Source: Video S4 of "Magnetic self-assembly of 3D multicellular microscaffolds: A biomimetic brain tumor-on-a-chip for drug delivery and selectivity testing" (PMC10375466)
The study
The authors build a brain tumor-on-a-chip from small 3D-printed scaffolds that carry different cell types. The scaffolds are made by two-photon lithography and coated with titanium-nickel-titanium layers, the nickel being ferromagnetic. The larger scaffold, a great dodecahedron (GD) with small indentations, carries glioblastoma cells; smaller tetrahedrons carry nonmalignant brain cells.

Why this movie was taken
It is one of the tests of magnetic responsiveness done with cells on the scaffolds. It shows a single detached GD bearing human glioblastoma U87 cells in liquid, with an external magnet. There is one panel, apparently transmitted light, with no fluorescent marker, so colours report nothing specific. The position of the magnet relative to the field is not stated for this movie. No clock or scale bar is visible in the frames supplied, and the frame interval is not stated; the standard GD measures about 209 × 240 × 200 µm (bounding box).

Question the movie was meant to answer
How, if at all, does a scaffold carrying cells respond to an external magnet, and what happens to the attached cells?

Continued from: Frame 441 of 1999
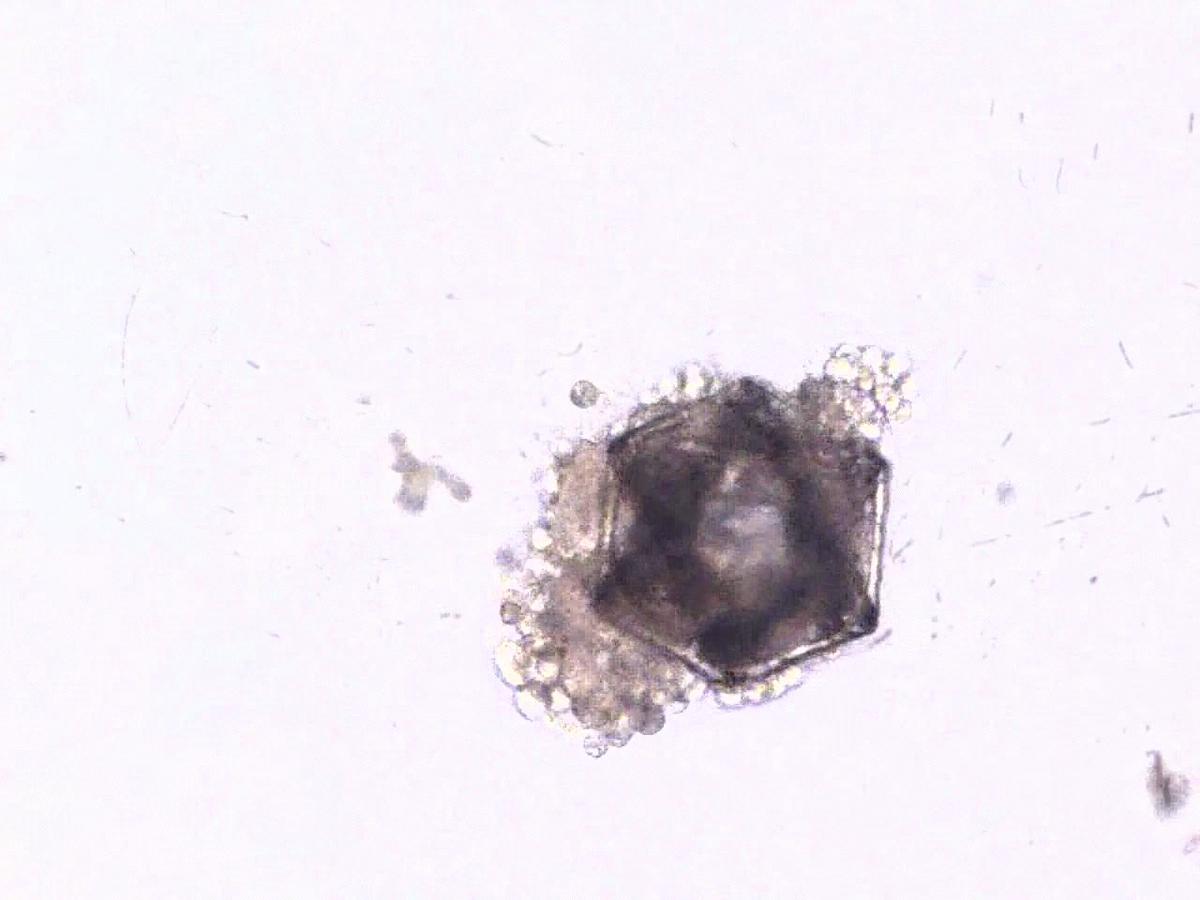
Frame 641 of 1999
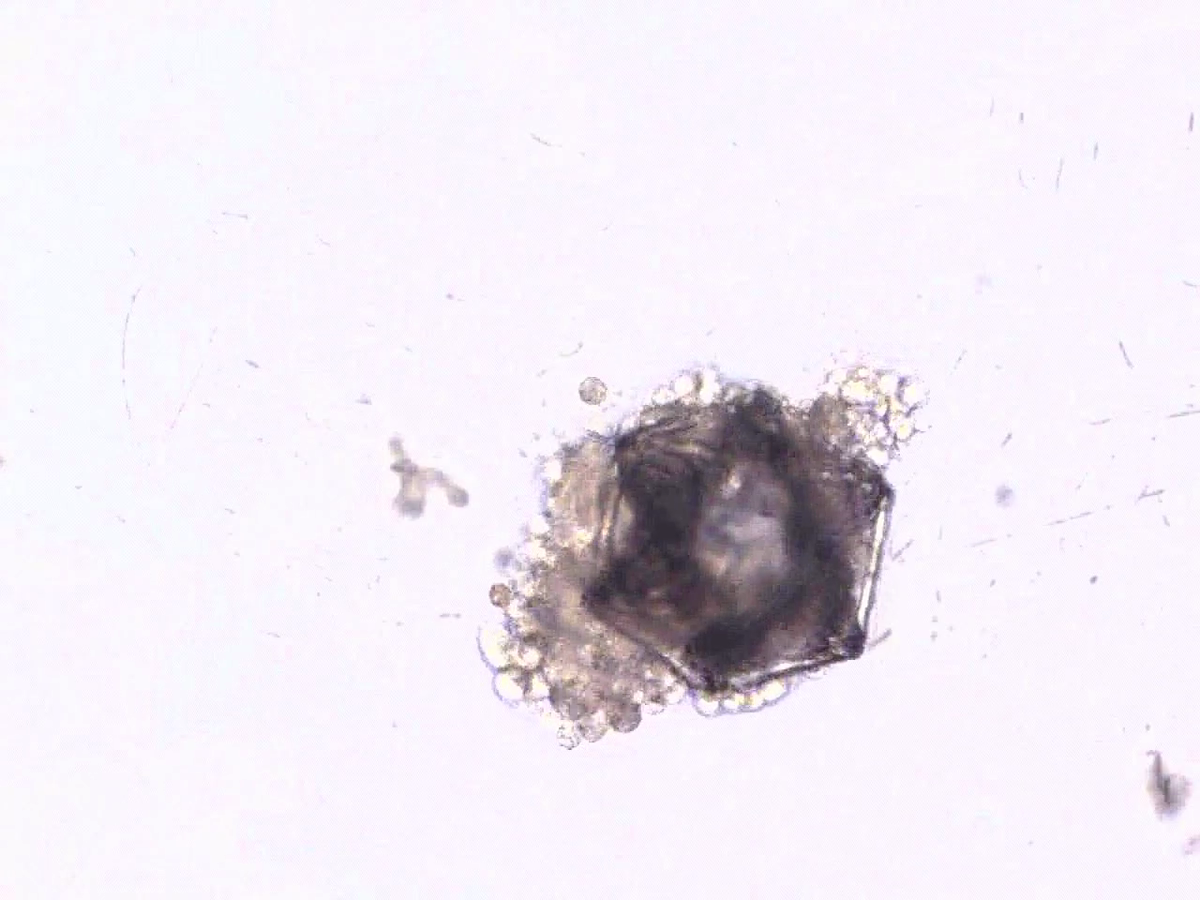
The cell-laden scaffold first eases less than 1° farther counterclockwise over three images, in shrinking amounts, and then turns about 7° clockwise across the last two. The fading approach followed by a fresh swing back to the original sense looks like an overdamped body settling at one heading and then being given another. That favours a changing torque on the nickel, as from a magnet moved by hand. Far corners move about 20 µm and the centre about 7 µm during the swing, so twisting dominates over towing. The outline rotates without foreshortening, so the scaffold stays flat.

The U87 mass, opposite cluster, edge rows and the darker round cell turn with the metal without visible loss. The outlying round cell shows both halves of a loose link. While the scaffold is almost still it creeps 1-2 µm back toward its resting place beside the flank, and in the clockwise swing it falls behind again, covering about 60% of its rigid path overall. Recovery with the scaffold nearly at rest is hard to get from fluid drag alone. The blurred body moves about 5 µm with the clockwise swing, a small part of its rigid path. The neighbouring clumps drift only a few micrometres.

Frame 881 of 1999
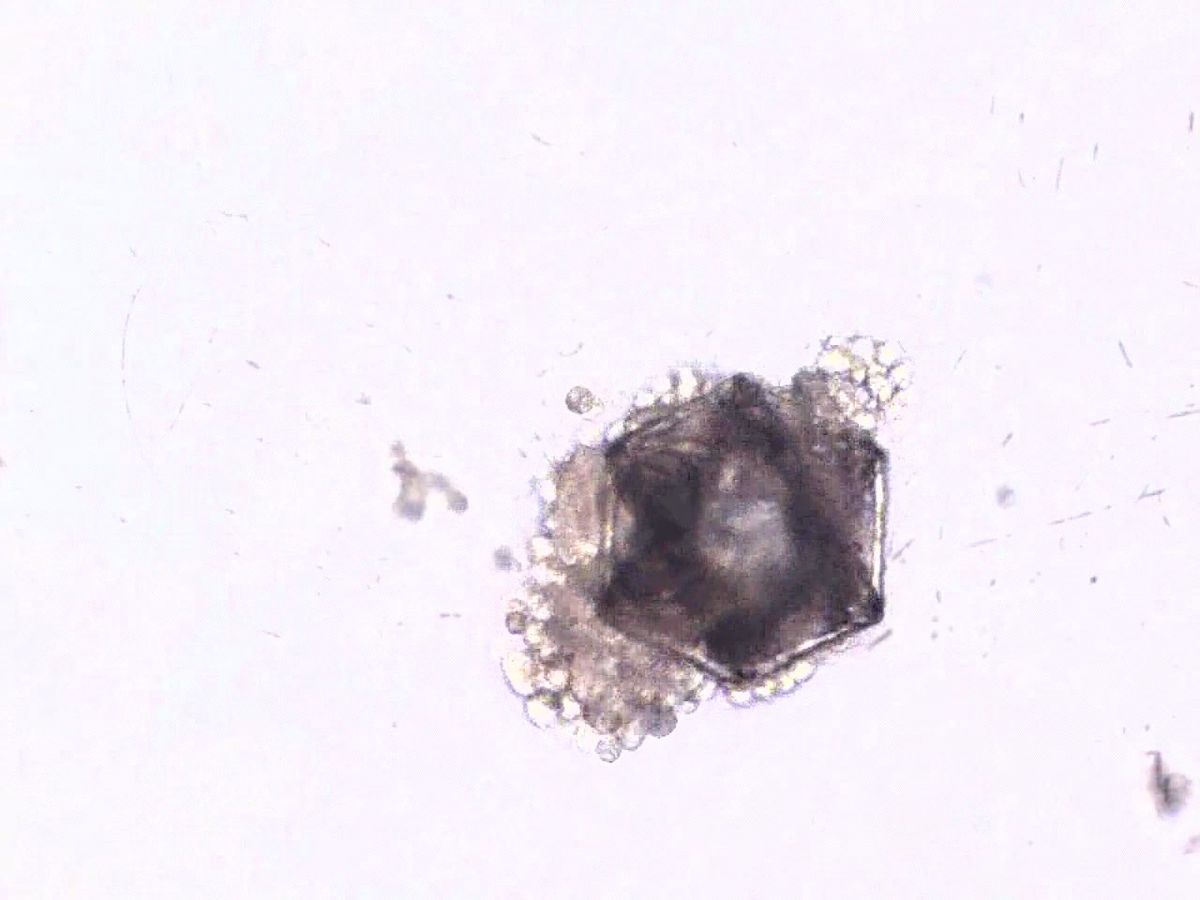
The cell-laden scaffold first creeps about 3° farther clockwise, then reverses by about 13° counterclockwise over two images, the largest reversal so far. Far corners travel more than 35 µm and the centre about 12 µm, because the turn pivots about 50 µm off centre, toward the large U87 mass. Two reversals now favour a changing torque on the nickel, probably from a moved magnet. The slow end of the clockwise swing, fading in its last images, looks like settling toward a heading that the field allows. The outline is not foreshortened at either end, so the turn stays in plane.

The U87 mass, opposite cluster, edge rows and dark round cell turn together without visible loss, so their bonds also withstand this swing. The outlying round cell covers about two-thirds of its rigid path and crosses from trailing on one side to trailing on the other. The blurred body is moved about 6 µm during the clockwise creep, nearly as far as the mass margin next to it, then returns only about 4 µm as the mass leaves. It is probably pushed, or dragged through a thin fluid layer, rather than attached. The separate clumps move no more than about 2 µm, arguing against bulk flow.

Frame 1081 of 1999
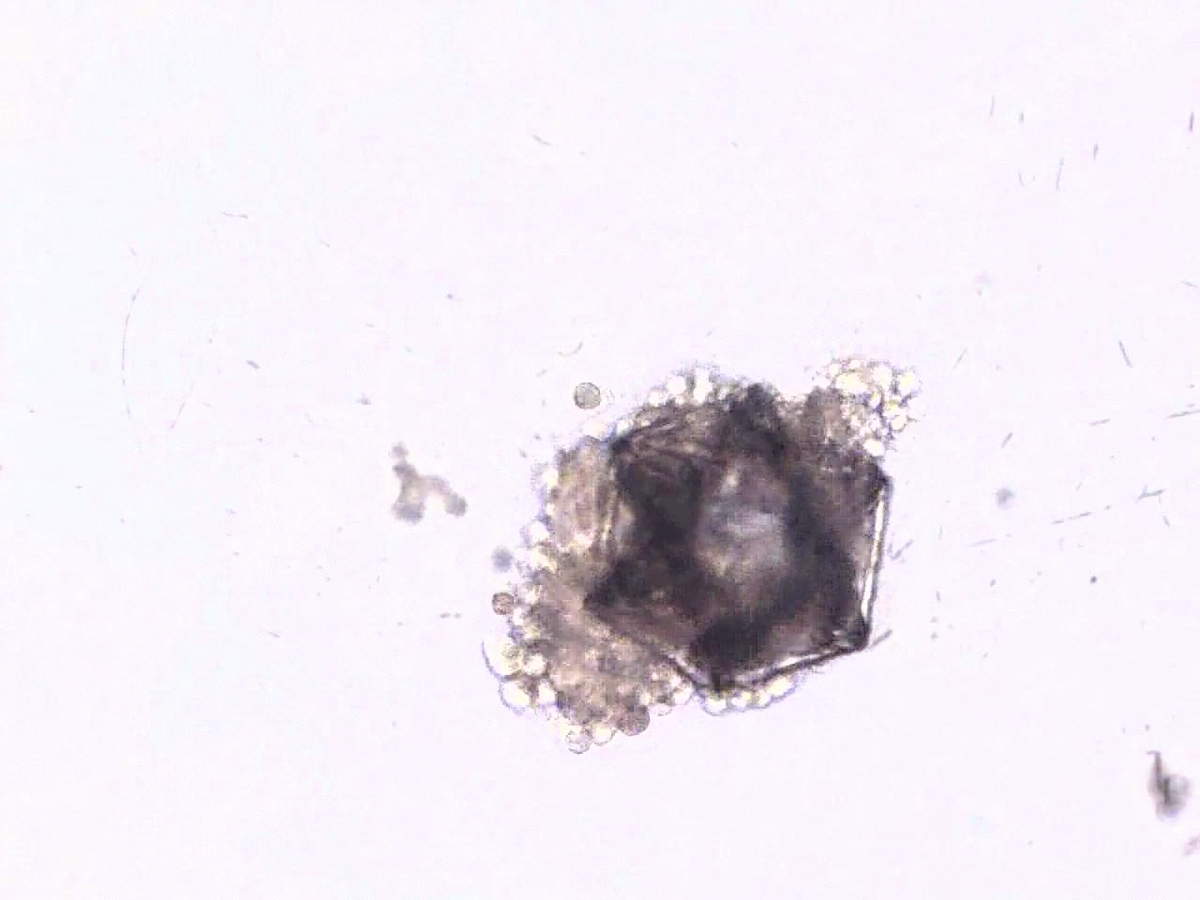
The cell-laden scaffold first settles about 2° farther counterclockwise in shrinking steps, then swings back about 9° clockwise across the last two images, with far corners moving about 26 µm. The same sequence has now followed each reversal: a fast turn, a fading approach, then a turn the other way. It fits torque on the nickel twisting the body toward one heading and then another, with viscous drag setting the slow finish. The magnet was probably moved between two places. The centre travels about 10 µm because the pivot again lies toward the large U87 mass, so this is rotation rather than towing, and no foreshortening shows.

Cells deep in the U87 mass and those at its tip travel as expected of rigidly attached cargo, and the opposite cluster and edge rows follow without visible loss. Their bonds therefore tolerate repeated reversals. The outlying round cell recovers about 2 µm while the scaffold settles, then falls about 4 µm behind in the new swing. That lag and recovery fit a flexible link, probably the pale refractile cell it touches, better than free entrainment. The blurred body moves out and back by only 2-3 µm and the clumps by less, arguing against bulk flow.

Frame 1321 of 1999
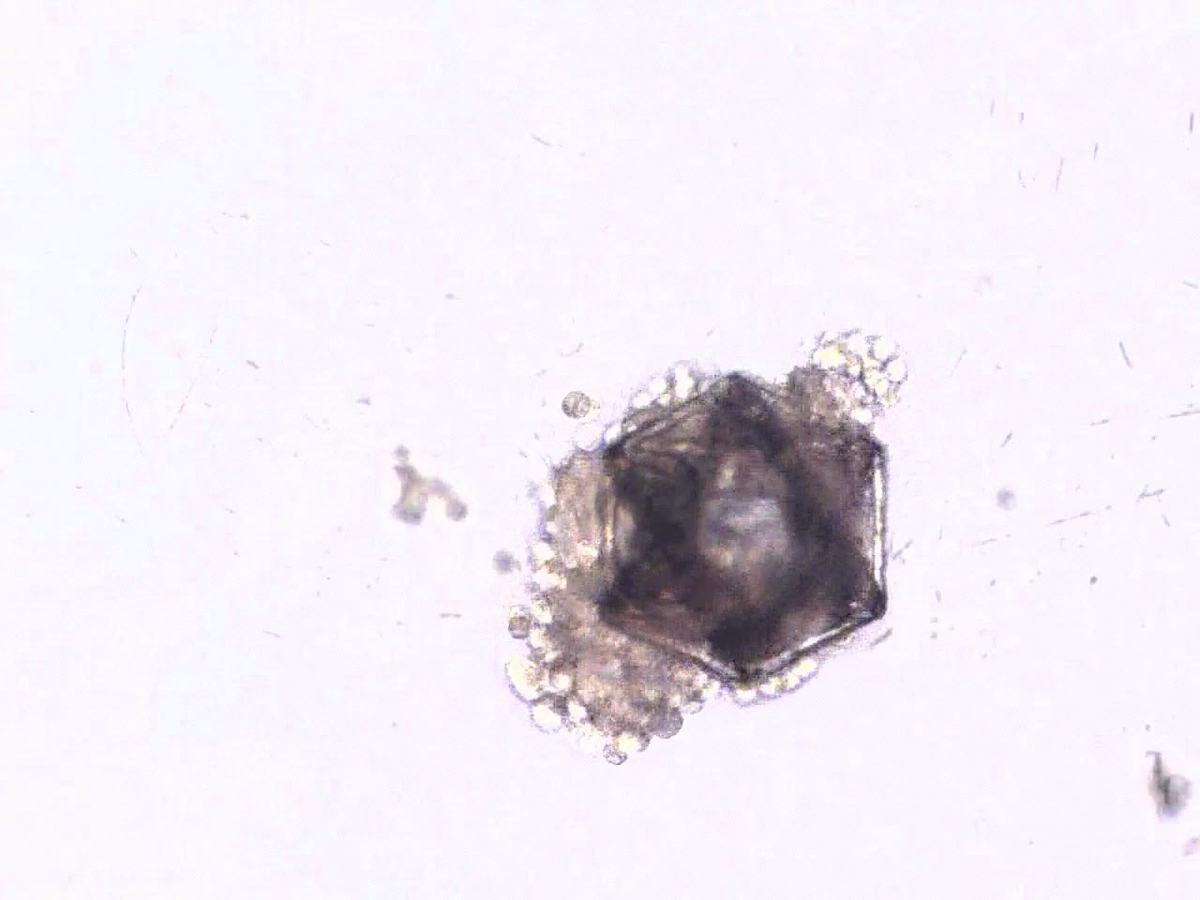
The cell-laden scaffold reverses once more: it settles about 2° farther clockwise in shrinking steps, then turns about 11° counterclockwise, spread over three images at 3-4° each. Far corners shift about 30 µm and the centre about 11 µm during that return. The even pace, instead of one large step, fits torque on the nickel following a slowly moved magnet better than a corner suddenly slipping. The outline stays undistorted, so the body keeps turning in plane about a point on the side of the large U87 mass.

The U87 mass, opposite cluster, edge rows and dark round cell turn together without visible loss, so their attachments tolerate another reversal. The outlying round cell covers about two-thirds of its rigid path and crosses to the other side of its resting place, trailing by about 5 µm across this swing. Lagging in both directions by a similar amount is expected of a cell held by a soft link and slowed by fluid. The blurred body is drawn back about 5 µm as the mass withdraws from it, far less than the mass itself moves. The separate clumps move 2 µm or less, again arguing against bulk flow.

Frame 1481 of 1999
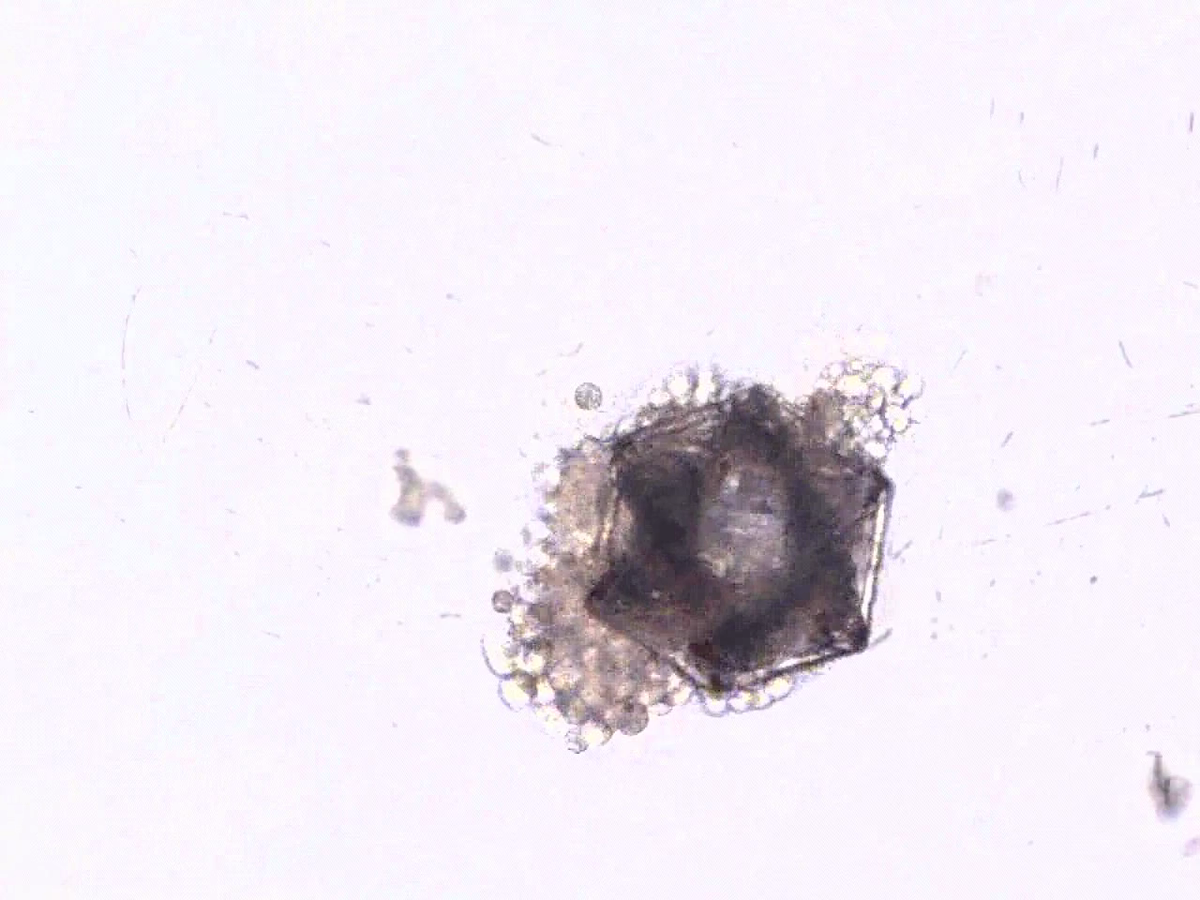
The cell-laden scaffold settles about 1° farther counterclockwise and then comes to rest, before swinging about 11° clockwise in a single image interval. This further reversal again fits torque on the nickel that changes sign, most likely as the magnet is moved. The turn takes one interval where the previous return took three, so the magnet may have been moved faster, or a corner may have slipped free. The far corner shifts about 30 µm and the centre about 10 µm, the pivot lying toward the large U87 mass as before, with no foreshortening of the facets.

The U87 mass, its tip, the opposite cluster, the edge rows and the dark round cell all move as rigidly attached cargo, with no visible loss. The outlying round cell creeps 1-2 µm back toward its resting place while the scaffold is nearly still. It then lags by nearly 5 µm in the fast turn, covering about two-thirds of its rigid path over the interval. Recovery at rest points to a flexible link rather than to entrainment. The blurred body and separate clumps shift only 1-3 µm, arguing against bulk flow.

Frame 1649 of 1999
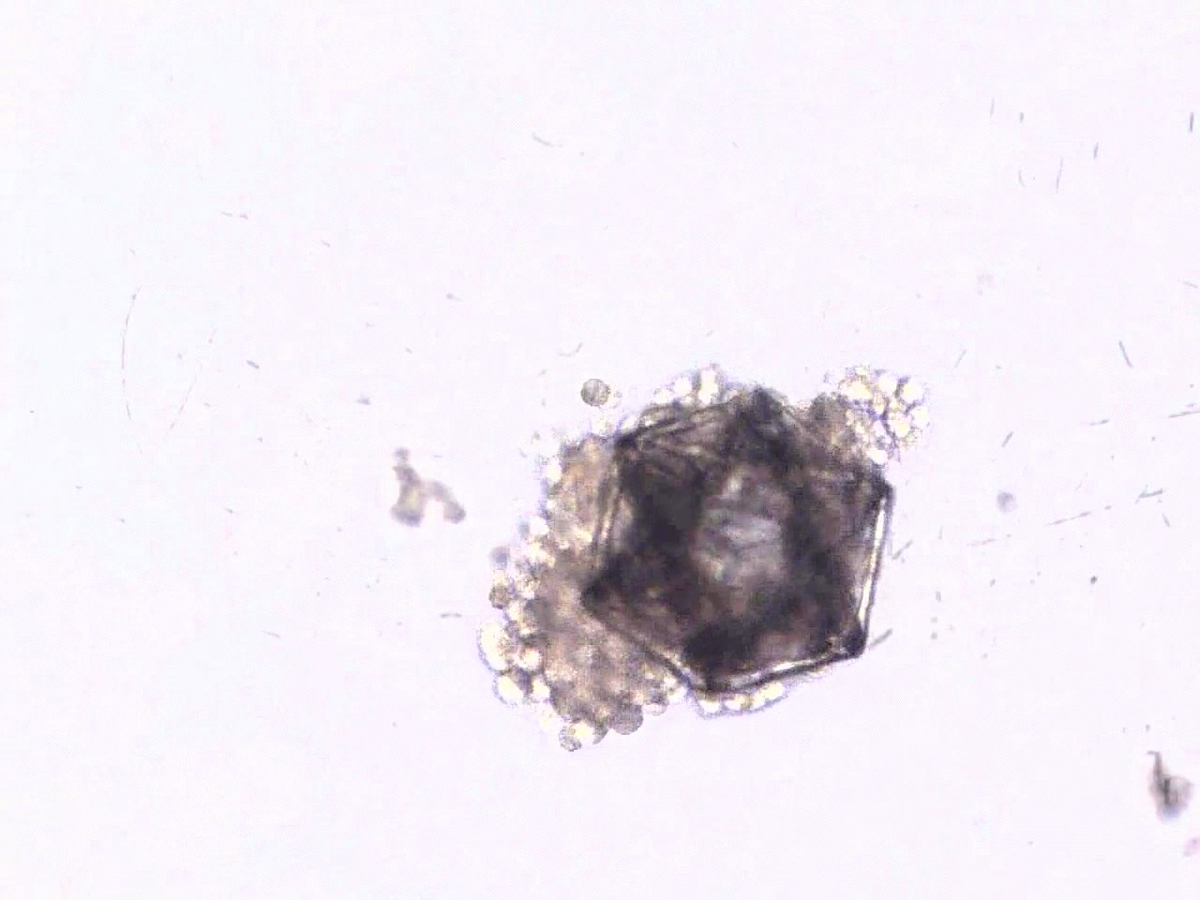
The cell-laden scaffold finishes the clockwise swing, turning about 3.5° more in shrinking amounts, 2.7°, 0.5° and 0.2°, and then begins to reverse, by about 1.4° counterclockwise in the last new image. The fading approach repeats the end of the earlier swings, as if the body were easing to where torque on the nickel is balanced. The small reversal suggests that the torque has changed again, probably because the magnet has started to move. The outline stays undistorted, so neither movement needs a tilt.

The U87 mass, its tip, the opposite cluster, the edge rows and the dark round cell shift with the metal, without visible loss. The outlying round cell travels farther than a rigid cargo would, recovering 1-2 µm of its lag while the scaffold settles. This catch-up favours a flexible link over entrainment, which should fade as the scaffold slows. The blurred body is shifted about 5 µm as the mass margin closes on it, then stays nearly still as the mass draws back. The separate clumps hold still, so bulk flow remains unlikely.

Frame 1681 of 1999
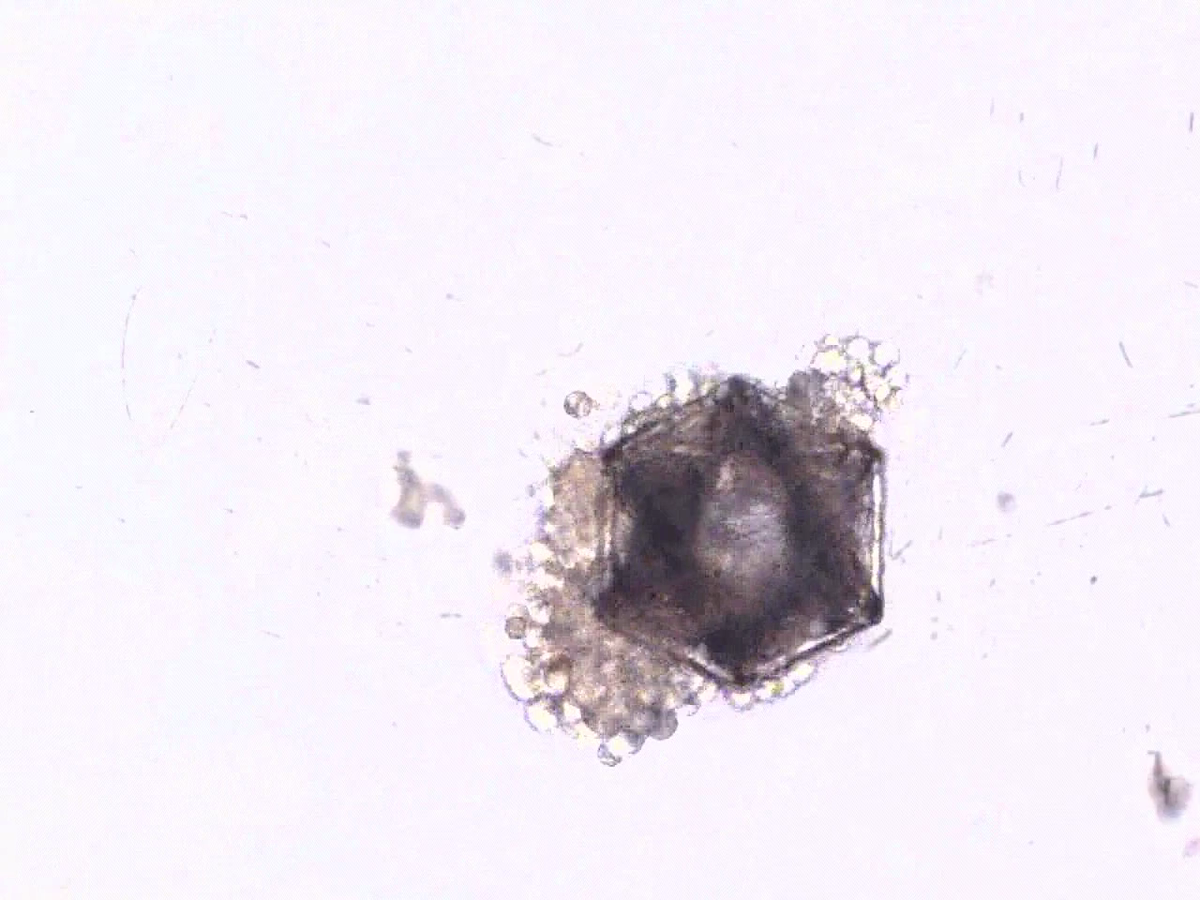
The cell-laden scaffold swings counterclockwise by about 10° in a single image interval, so far corners move about 30 µm while the centre travels 8-9 µm about a pivot on the side of the large U87 mass. Twisting by torque on the nickel still outweighs towing. The previous counterclockwise swing took three intervals for about the same angle, so this one is faster, probably because the magnet was moved more quickly; a caught corner slipping free would look the same. The facets rotate without foreshortening.

The U87 mass, its tip, the opposite cluster and the dark round cell keep their rigid paths without visible loss. Because the real time between images is unknown, the drag on each cell cannot be worked out, so their survival shows that the bonds exceed this load but not by how much. The outlying round cell covers about three-quarters of its rigid path and ends about 6 µm behind. The bigger lag in the faster turn is what viscous drag on a softly linked cell predicts. The blurred body is drawn back about 4 µm, a small part of the path of its neighbours, and the separate clumps scarcely move, arguing against bulk flow.

